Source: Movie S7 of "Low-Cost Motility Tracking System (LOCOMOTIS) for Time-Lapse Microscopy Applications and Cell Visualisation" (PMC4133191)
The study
The authors build a time-lapse system from three identical inexpensive USB digital microscopes, inverted under a heated stage and run from one computer, and try it on several kinds of cells and assays.

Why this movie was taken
It is one of three scratch assays filmed in parallel, one well per microscope; this is camera 3. MDA-MB-231 human breast cancer epithelial cells were grown to near full confluence in a 6-well plate and scratched with the tip of a sterile scalpel. No test treatment is mentioned. Transmitted light from an overhead LED lamp, no fluorescent marker; single panel, 8-bit grey, drift-corrected in ImageJ. Thermostat set to 37°C, no CO2 supply. The paper states one image every 4 min for 10 h, but the file has 240 frames (150 expected), so the true frame interval is unsure. No clock or scale bar; at the system's maximum magnification a 640-pixel-wide image spans 0.99 mm, but the magnification used here is not stated. The paper does not identify the paired vertical lines near the centre.

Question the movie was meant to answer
Can the low-cost microscope image the cells and the scratch well enough for a scratch assay, and what do the cells do over the recording?

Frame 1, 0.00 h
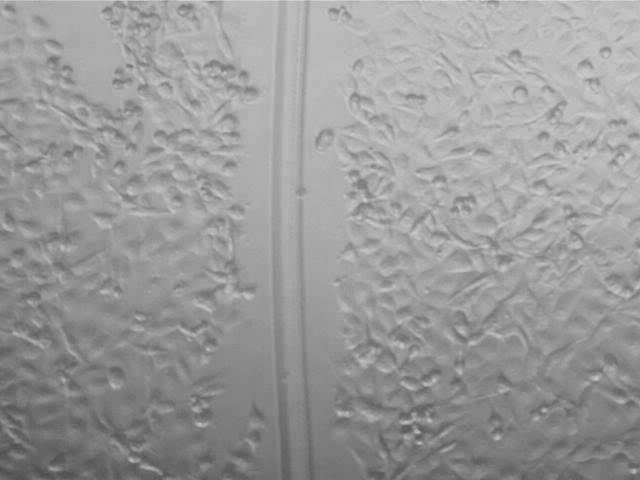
MDA-MB-231 cells are triple-negative breast cancer cells with a mesenchymal character. In other work they make little or no E-cadherin, so they hold their neighbours loosely and migrate mostly as individuals, extending actin-driven lamellipodia, gripping the substrate through integrins and pulling the rear in by myosin contraction. The scalpel has removed a strip of this near-confluent layer, freeing the border cells from crowding on one side. The assay asks whether they move into that space, although proliferation could also help fill it, and without supplied CO2 the medium's pH may drift and slow them.

At present the wound is fully open: two cell fronts face each other across a bare strip, with one rounded cell or small clump lying just off the right-hand front. The paired lines along the strip are probably a groove the blade cut into the plastic, which could itself guide or hinder crossing cells. Behind the fronts, many cells are spread and spindle-shaped, so they are attached and polarised, but in varied directions rather than toward the wound. Rounded, clustered cells along the ragged margins were probably loosened or injured by the blade; those deeper in the layer could be dividing, dying or poorly attached. A second bare patch at the upper left shows that the layer was incomplete or torn there too.

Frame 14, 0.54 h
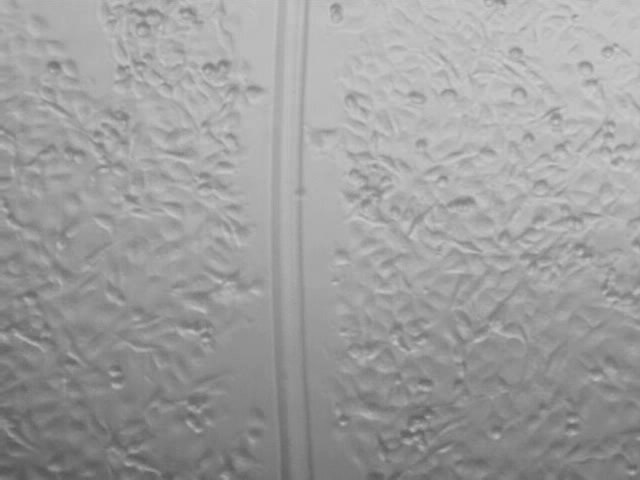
The border cells are re-attaching and spreading before any real advance. The clearest case is the rounded cell just off the right-hand front: over about a quarter of an hour it flattens into a pale fan, then reaches toward the groove. It is therefore alive and gripping the plastic, probably as integrin adhesions form and actin pushes out a lamellipodium. Several knobbly clumps along the margins and within the right-hand sheet also become lower and smoother, suggesting that some loosened cells were viable rather than fatally injured, although slightly softer focus exaggerates the flattening.

Both fronts have barely moved; a few left-border cells nudge outward, and the groove remains uncrossed. Such a lag is common after scratching, while cells recover and repolarise. Deep in the lower left sheet, a cell that has been a smooth ball since the start becomes two equal, stacked bodies within about five minutes, at roughly 0.5 h. That is most likely cytokinesis, so the layer is still proliferating. A tight pair deep in the right sheet could be similar, but neighbouring cells rounding together would look alike. The upper-left bare patch remains open.

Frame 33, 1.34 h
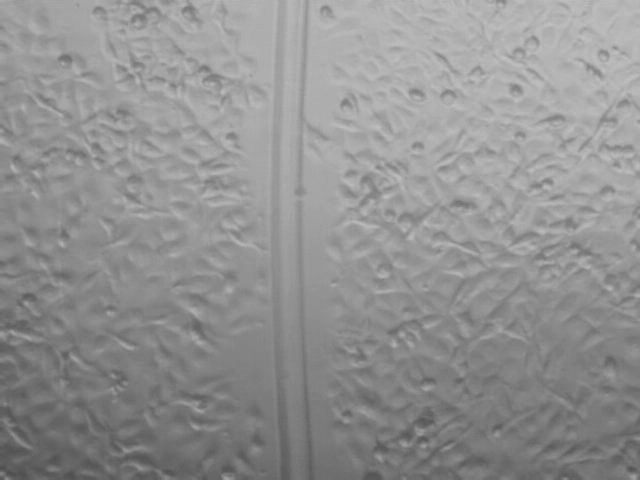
The border cells are moving from re-attachment to protrusion, and the fronts now begin a slow advance: the empty share of the plastic beside the groove falls from about 60% to 50%, most clearly midway along the left border. The scout cell off the right-hand front narrows from a fan into a slender, forked spindle whose tip meets the near edge of the groove and stays there. It has probably committed to one dominant protrusion; its pause could mean the groove lip obstructs it, or simply that it is not pulling its rear forward.

On the left border, the rounded outermost cell spreads, and lower down another cell sends a thin process almost to the groove. Pale, flat margins on the right border suggest lamellipodia. These extend separately, fitting loosely coupled migration.

The equal pair in the lower left sheet sends out branches by about 0.7-1.1 h and then becomes lobed. This fits daughters respreading and blebbing after division. The tight pair near the upper left margin flattens and one deep in the right sheet is no longer distinct. Cells also encroach on the upper-left bare patch, so free space seems to attract spreading there too.

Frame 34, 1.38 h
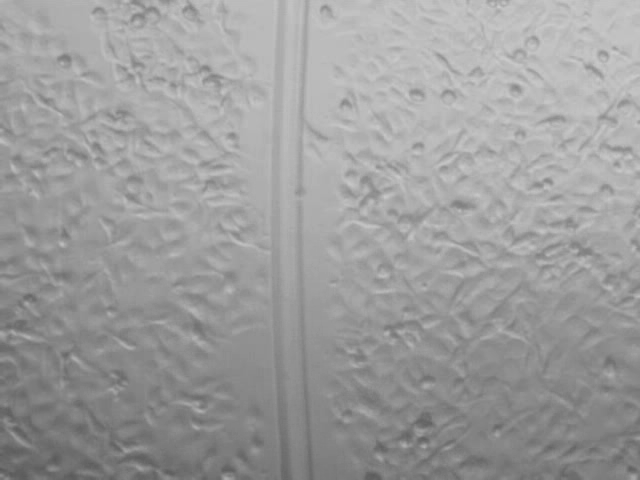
The left-hand border cell is still extending its leading process: the thin strand seen earlier now touches the near edge of the groove, while its body and the surrounding front stay put. Actin polymerisation at the tip can outpace adhesion turnover and myosin-driven retraction of the rear, so a cell can probe ahead within minutes and move its body only later. The scout cell opposite still rests its tip at the other lip, so both sides have now reached the groove without crossing it. That fits an obstacle, but the interval is too short to tell.

In the right-hand sheet, a knobbly clump near the wound changes its outline quickly, with its lobes rearranged rather than the whole clump moving. This is probably surface blebbing, which can occur in recovering, dividing or dying cells. At the upper edge of that sheet, two small round bodies appear where one was evident, possibly a division, though a cell entering the field would look similar.

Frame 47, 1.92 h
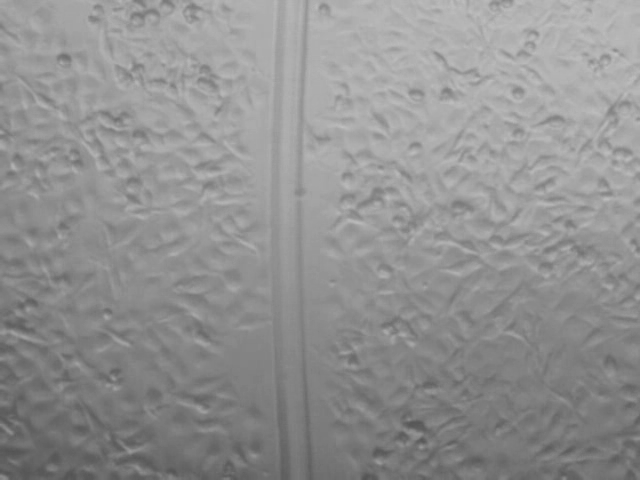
The border cells are now cycling between protrusion and retraction, while the fronts creep forward underneath that cycle: the empty share of the plastic beside the groove drops from about 50% to 44%. The two processes that had reached the groove both withdraw: the scout cell's tip holds for about ten minutes, then shortens into a compact, low body still near the lip, while the left-border strand slips back from the opposite edge. Weak new adhesions probably let go while myosin pulled the tips back, so my suggestion that the scout had committed to one protrusion now looks premature. Retraction at both lips fits an obstacle, but ordinary probing would look the same. Lower on the left border, another thin process now reaches the groove.

Recovery continues along the margins: a rounded left-border cell becomes a spindle angled toward the wound, and one on the right flattens. Deep in the upper right sheet, a dark spindle draws in beside a smooth ball by about 1.6 h and then breaks into small lobes, while the ball itself stays round. Strong cortical contraction with blebbing is the likeliest cause; apoptosis or division is possible. Nearer the wound, another group rounds up and becomes lobed.

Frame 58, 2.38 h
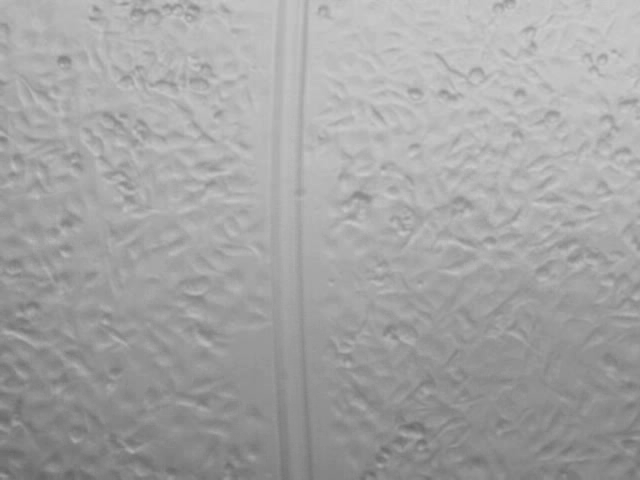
The clearest activity is now inside the right-hand sheet, while the fronts keep advancing slowly; about 40% of the plastic beside the groove is still empty, against over 60% at the start. In the sheet's upper part, a wavy, elongated cell bulges and within about ten minutes, by 2.2 h, rounds into a smooth ball that keeps thin tails along its former axis and stays round. This is probably mitotic rounding: in other cells, adhesions loosen, cortical myosin tightens and retraction fibres mark the old footprint. It has not divided, and rounding after partial loss of adhesion can look much the same (PMC10165398).

Nearer the wound, the lobed group sharpens into a rosette, then softens without dispersing. Vigorous blebbing fits this, but its fate is unclear. Just below it, a round cell turns irregular and low, perhaps respreading or dividing. The lobes beside the ball deep in that sheet draw apart into two bodies, one growing a thin tail, which fits respreading better than apoptotic fragmentation.

At the wound, the lower left process still touches the groove, a right-border cell flattens, and the scout cell stays near its lip. No cell has crossed.

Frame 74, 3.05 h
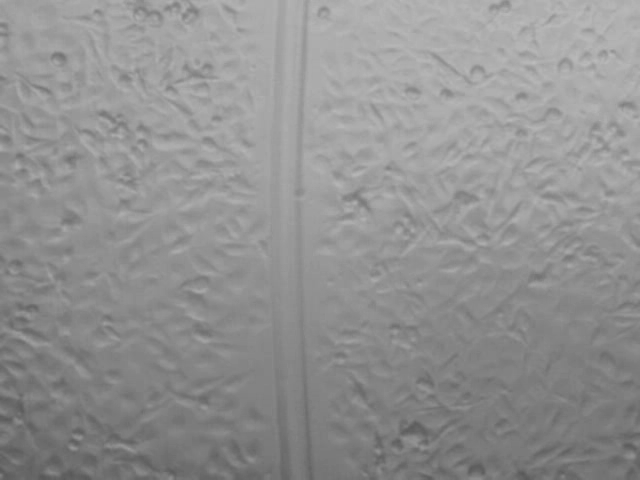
The sheets are dividing and remodelling while the fronts creep on: the empty share of the plastic beside the groove falls from about 40% to a third, mostly on the right. In the lower left sheet, a cell that has been a smooth ball for at least half an hour splits within about five minutes, near 3.0 h, into two bodies of equal size. That speed and symmetry make cytokinesis much the likeliest reading, though the daughters have not yet spread.

In the upper right sheet, the round cell with tails stays round for the whole interval of roughly 40 minutes. That is compatible with mitosis awaiting chromosome alignment, although stress or detachment remains possible and the uncertain frame interval blurs the timing. A second cell nearby, toward the sheet's outer side, also rounds up.

Deep in the right sheet, an irregular group progressively breaks into a rosette of lobes, probably by vigorous blebbing; apoptosis is plausible but unproven.

On the left border, one cell extends a small fan to the groove's lip and holds it there, while the lower process that had touched the groove withdraws. This continues the earlier probing cycle, and no cell has visibly crossed.

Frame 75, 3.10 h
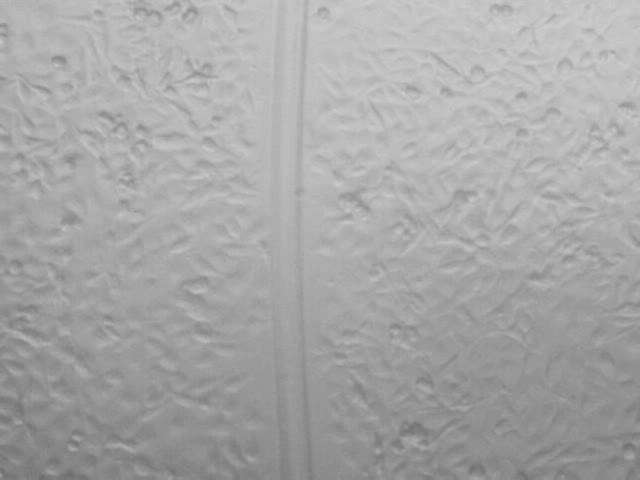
The cell surfaces are changing faster than the fronts are moving. Over about three minutes, a hunched, low cell in the middle of the right-hand sheet turns from one smooth arch into two or three small lobes, keeping its thin tail. Bleb formation is the likeliest cause: in other cells, cortical contraction pushes membrane off the actin cortex within tens of seconds. Early cleavage is less likely, because the lobes look unequal and no round stage came just before. Just below it, a small cell among the spindles looks rounder, probably as its adhesions loosen, and a clump low in the same sheet looks more knobbly, although the brighter lighting makes such outlines less certain.

The round cell with tails has still not divided. The equal pair in the lower left sheet persists without spreading, as expected of daughters only minutes after cytokinesis. The left-border fan stays at the groove lip, and no cell has crossed.

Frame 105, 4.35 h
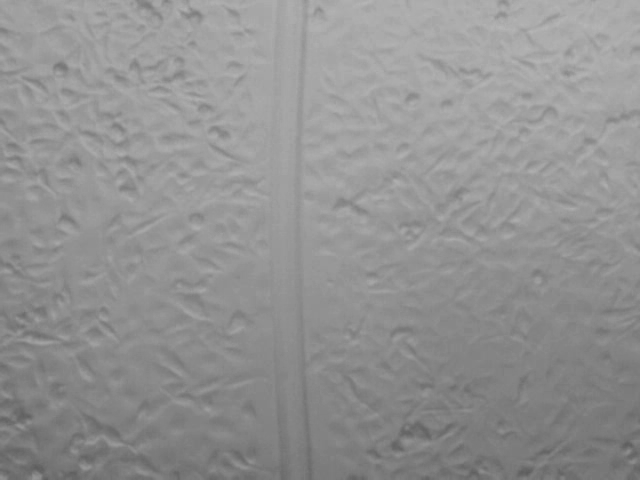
The cells divide, re-spread and keep closing the margins. In the upper right sheet, the round cell with tails elongates at about 3.2 h and by 3.3 h is two stacked bodies, after roughly an hour as a ball; from 3.5 h they flatten into a low, lobed band along the former axis. Its outer neighbour, round since about 3.0 h, splits into two equal bodies near 3.6 h, which then move slowly apart. Both sequences fit mitosis, cytokinesis and re-spreading of daughters along their old adhesions.

Elsewhere renewed adhesion dominates. Beside the wound, the knobbly right-border clump becomes branched spindles, and a lobed group lower down becomes an arched cell with a tail. A lobed cluster deep in the right sheet gives way to lower, elongated shapes, which weakens my apoptosis suggestion there. In the left sheet another cell rounds up by about 3.7 h and stays round, a new candidate for mitosis.

The empty share of the plastic beside the groove falls from about a third to a quarter, and cells on the upper right border now reach the lip. On the left border, the lower process lengthens almost to the groove and an upper one reaches its lip, while the earlier fan fades. The groove itself remains uncrossed.

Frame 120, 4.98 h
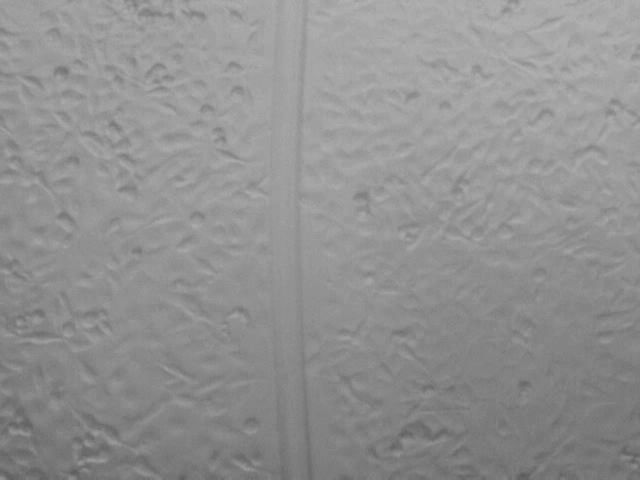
Many cells are rounding and blebbing again while the margins go on filling, with under a quarter of the plastic beside the groove now empty. On the upper left border, a slanted spindle rounds into a ball by about 4.65 h, and lower on the same border a wedge-shaped cell does so by about 4.7 h; both stay round. A spindle low in the right sheet rounds over the same period, then turns lobed. All are mitotic candidates, but loosened adhesions under stress, perhaps from pH drift, would look similar. The left-sheet cell already suspected of mitosis is still undivided after more than an hour, weakening that reading.

On the left border, a hunched cell first smooths, then in the last 10–15 minutes breaks into an arch fringed with small beads. This is probably intense blebbing and possibly early apoptosis, though fragmentation is not proven. Across the wound, the branched right-border cells contract into a compact clump, slightly farther from the groove.

The lower left process shortens, while the upper one still grips the lip. No cell has crossed.

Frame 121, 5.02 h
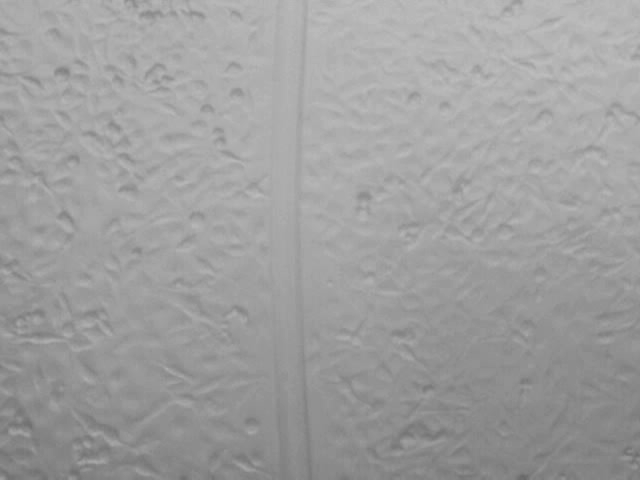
The cells are mostly holding their state over these two to three minutes, so the net position of both fronts tells us nothing new. The clearest change is in the upper right sheet, where an irregular, low cell draws up into a smoother, rounder body beside an already round neighbour. Cortical actomyosin tension combined with loosened adhesions probably drives this. It could be entering mitosis, but stress or detachment would look similar, and one time step cannot show whether it will stay round. Lower in that sheet, the recently lobed cell looks flatter and less distinct, perhaps re-spreading, though the brighter lighting also softens its outline.

The beaded arch on the left border persists in a slightly altered shape without scattering, so blebbing remains more likely than completed fragmentation. The two suspected mitotic cells in the left sheet stay round and undivided, and the right-border clump stays compact. The upper process remains at the groove lip, with no visible crossing.

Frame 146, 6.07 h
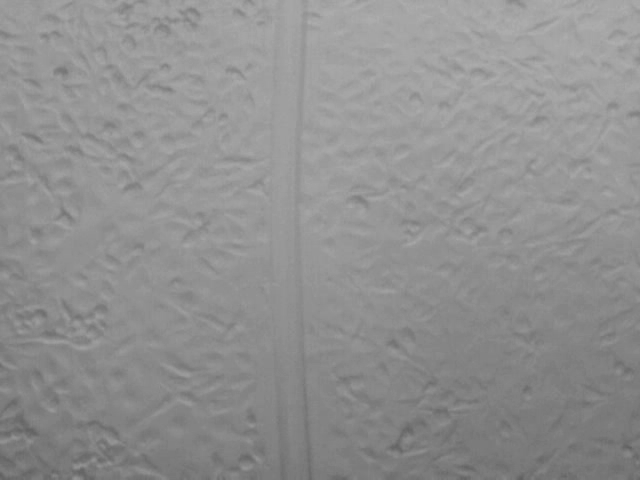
The cells are turning over their adhesions in opposite directions at once, with two probable divisions on the left border. The ball high on that border becomes two bodies by about 5.15 h, roughly half an hour after rounding, and they draw apart over the next half hour. The ball near the lower left border becomes a stacked pair by about 5.4 h, some 40 minutes after rounding, though its daughters have not clearly spread. By contrast, the longer-rounded cell behind the border stays a ball for more than two hours, then abruptly breaks into a chain of lobes in the last five to ten minutes. An abnormal or delayed division, or violent blebbing, would fit better than simple re-attachment.

The beaded arch on the left border draws out by about 5.5 h into a spindle that persists, so my early-apoptosis suggestion there now looks wrong; its blebbing was reversible.

Across the wound, the compact right-border clump opens into an arched cell with a process pointing back into the sheet, so polarity is not consistently wound-directed. Conversely, an upper left-border spindle lengthens almost to the groove, probably by actin-driven protrusion. In the lower left sheet, a clump resolves into a rounded rosette. No crossing is visible.

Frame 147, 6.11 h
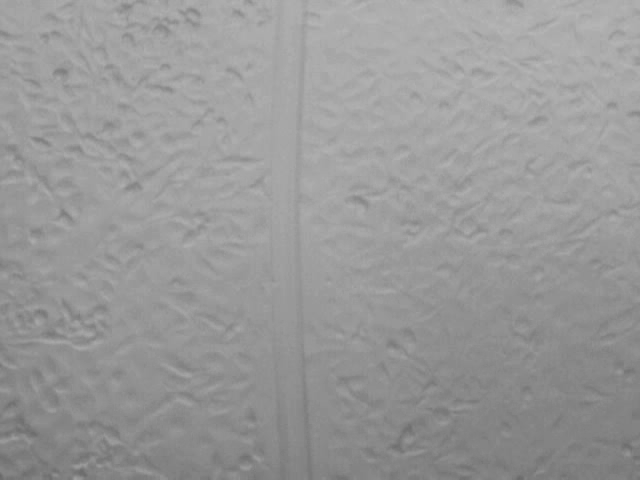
The cells are mostly holding their positions, but one spindle in the upper left sheet shifts along its own long axis, roughly toward the wound, by about a third to half of its length in two to three minutes. It already made similar, slightly smaller steps in the preceding minutes, so this is a sustained slide rather than a single jump. Its neighbours stay put, so this is not stage drift. Both ends move together, which fits a loosely held cell gliding with little adhesion rather than steady lamellipodial crawling, which is usually slower in other work. Passive displacement of a poorly attached cell, or the uncertain frame interval, could also explain the speed.

In the upper right sheet, a rounded cell looks lower, perhaps re-spreading, but the brighter lighting softens outlines across the field. The stacked pair near the lower left border persists without clearly spreading. The rosette in the lower left sheet also stays lobed, the left-border processes remain at or near the groove lip, and no cell has visibly crossed.

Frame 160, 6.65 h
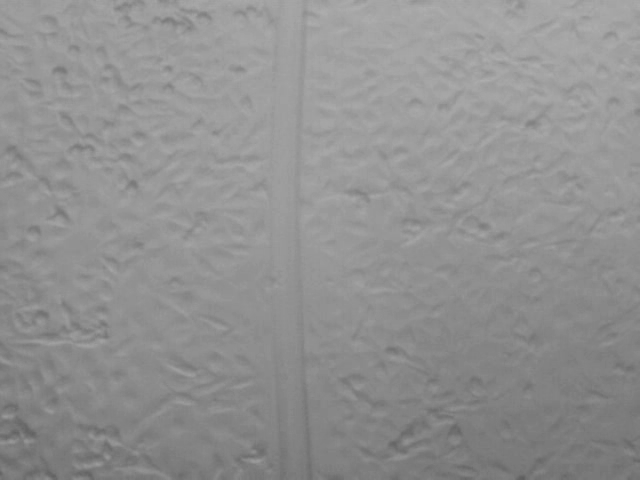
The cells are still trading shape against adhesion, but two of them now clearly travel. In the upper left sheet, the sliding spindle keeps going for about another ten minutes, until it abuts a stationary dark cell near 6.3 h; the two then form one lobed arch that stays put. Contact probably stopped it, and with both cells involved the lobes need not mean blebbing. At the left lip of the groove, a small body appears and by the end extends past the edge, somewhat less than halfway across. It is the first cell to put part of itself over the groove.

On the right border, the arched cell lowers by about 6.35 h into a spindle with thin processes at both ends, one now pointing toward the groove. Its earlier backward polarity was therefore not fixed; competing protrusions probably pull it both ways, so its body gains little.

Near the lower left border, a round cell flattens into an arch, and the stacked pair fades, compatible with daughters spreading. Low in the right sheet, a new round cell appears beside a loosening clump, a mitotic candidate. No cell has crossed.

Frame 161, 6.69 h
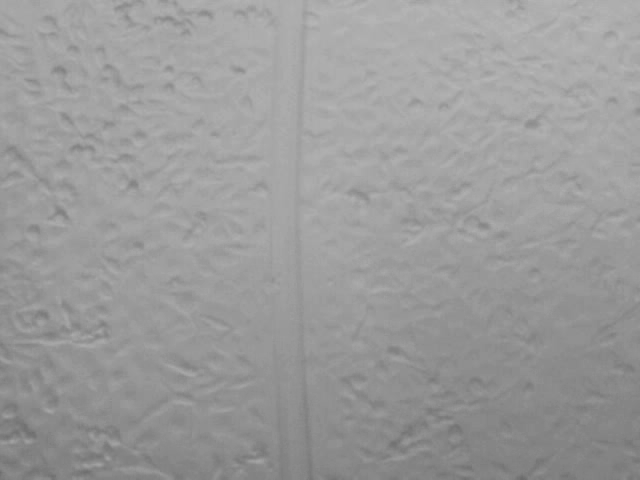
The cells are mostly holding their state over these two to three minutes, with a few drawing in their edges. The right-border spindle becomes a more compact, hunched body. Its process toward the groove is now hard to make out, while the one pointing back into the sheet persists, so the wound-directed protrusion I noted last time may already be withdrawing, probably as weak adhesions let go under myosin tension. The brighter, flatter lighting could also hide so thin a process.

In the upper right sheet, a cell that was already a compact, dark oval with a thin tail keeps that form and looks only slightly smoother. Cortical tension would hold such a shape, and it could precede mitosis, but stress or loosening would look the same. Lower on the right border, an elongated cell looks shorter and more arched.

The small body at the left groove lip still overlaps the edge. The long spindles deeper in the right sheet and the lobed arch in the upper left sheet persist. Neither front gains measurably in one step, and no cell has visibly crossed.

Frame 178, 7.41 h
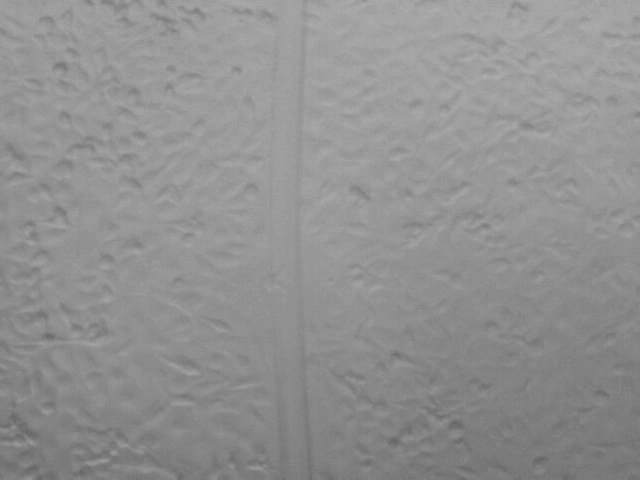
The cells keep swapping adhesion for contraction, but the left border is now probing into the groove itself. The small body at its near lip becomes a branched fan from about 6.95 h, and its tip reaches nearly halfway across by 7.2–7.4 h. Lamellipodia can therefore extend beyond the lip, so the groove hinders rather than bars them; no cell body has crossed. Below it, the lower left process lengthens toward the groove, and opposite, a cell low on the right border stretches into a spindle angled toward it.

On the right border, the hunched cell loses its backward process and becomes compact. Just below it, a low cell is rounded from about 7.0 h, elongates near 7.3 h and by 7.4 h is two stacked bodies, a probable cytokinesis close to the wound edge. A left-sheet cell also rounds by about 7.0 h without cleaving, so contraction under stress is as likely as mitosis there. The dark oval in the upper right sheet holds for some 20 minutes, then sends out processes from about 7.05 h, so its tightening was transient rather than mitotic entry.

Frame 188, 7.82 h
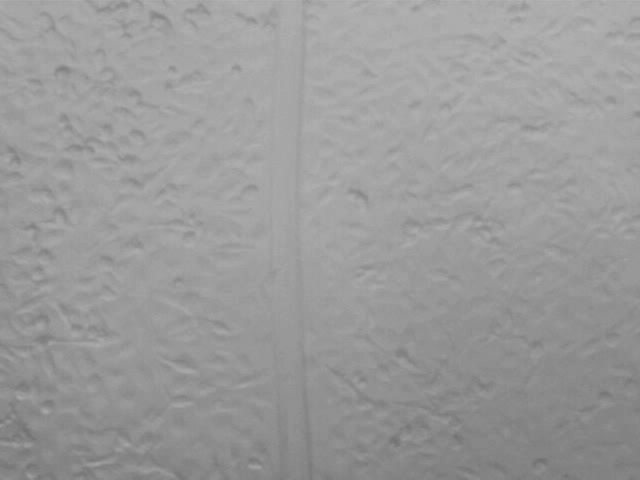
The border cell at the left groove lip keeps a smaller hold. Its branched fan shrinks over the first 10–15 minutes to a narrow, slanted body, but one thin tip still lies about halfway across the groove. Most of its young adhesions probably failed under myosin tension while one forward contact held. Below it, the long left-border process still reaches almost to the groove.

Across the wound, the stacked pair on the right border stays paired until about 7.65 h, then one body elongates and the other flattens. That is what daughters do when they re-spread after division. The compact right-border clump above them opens into a smooth arch late in the interval. Low in that sheet, spindles by about 7.6 h form a long, nearly continuous line running back from the wound; end-to-end contact or shared substrate tracks could align them. The ball near them, round for about an hour, stretches at 7.75 h and appears as two bodies by 7.8 h, possibly another division, although softer contrast makes the cleavage uncertain.

Conversely, near the bottom of the left border, a lobed clump is now a rounded body. No cell has visibly crossed.

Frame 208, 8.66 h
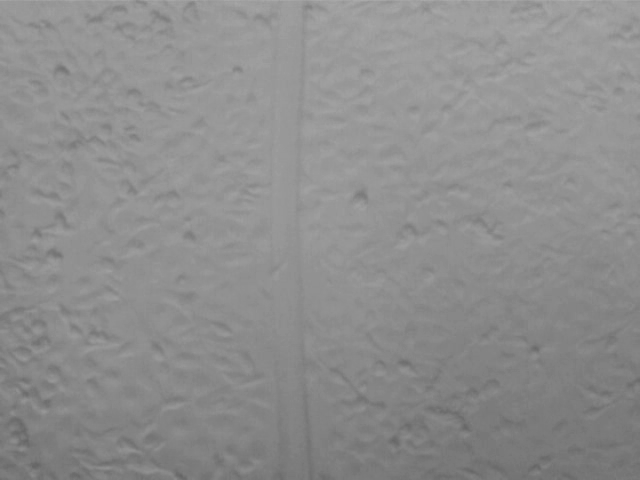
The cells are retracting and rounding again in the lower left sheet, while the groove is still being probed. A spindle behind the left border keeps its length until about 8.2 h, then within roughly 20 minutes draws up into a short oval at its end farther from the wound. Its wound-side adhesions probably failed first, so myosin tension pulled it backward. Deeper in that sheet, a long, straight process shortens, and by 8.5 h nearby cells form a cluster of rounded bodies; loosening under stress seems likelier than so many mitoses together.

The right-border arch extends a thin strand toward the groove at about 8.0–8.2 h, then contracts into a compact peak. The cell at the left lip thins into a slanted spindle whose tip stays just over halfway across the groove, so its forward adhesion persists even as its neighbours retract. Upper left-border cells also reach the lip.

Low in the right sheet, the aligned spindles separate into segments, suggesting transient contacts. No cell body visibly crosses.

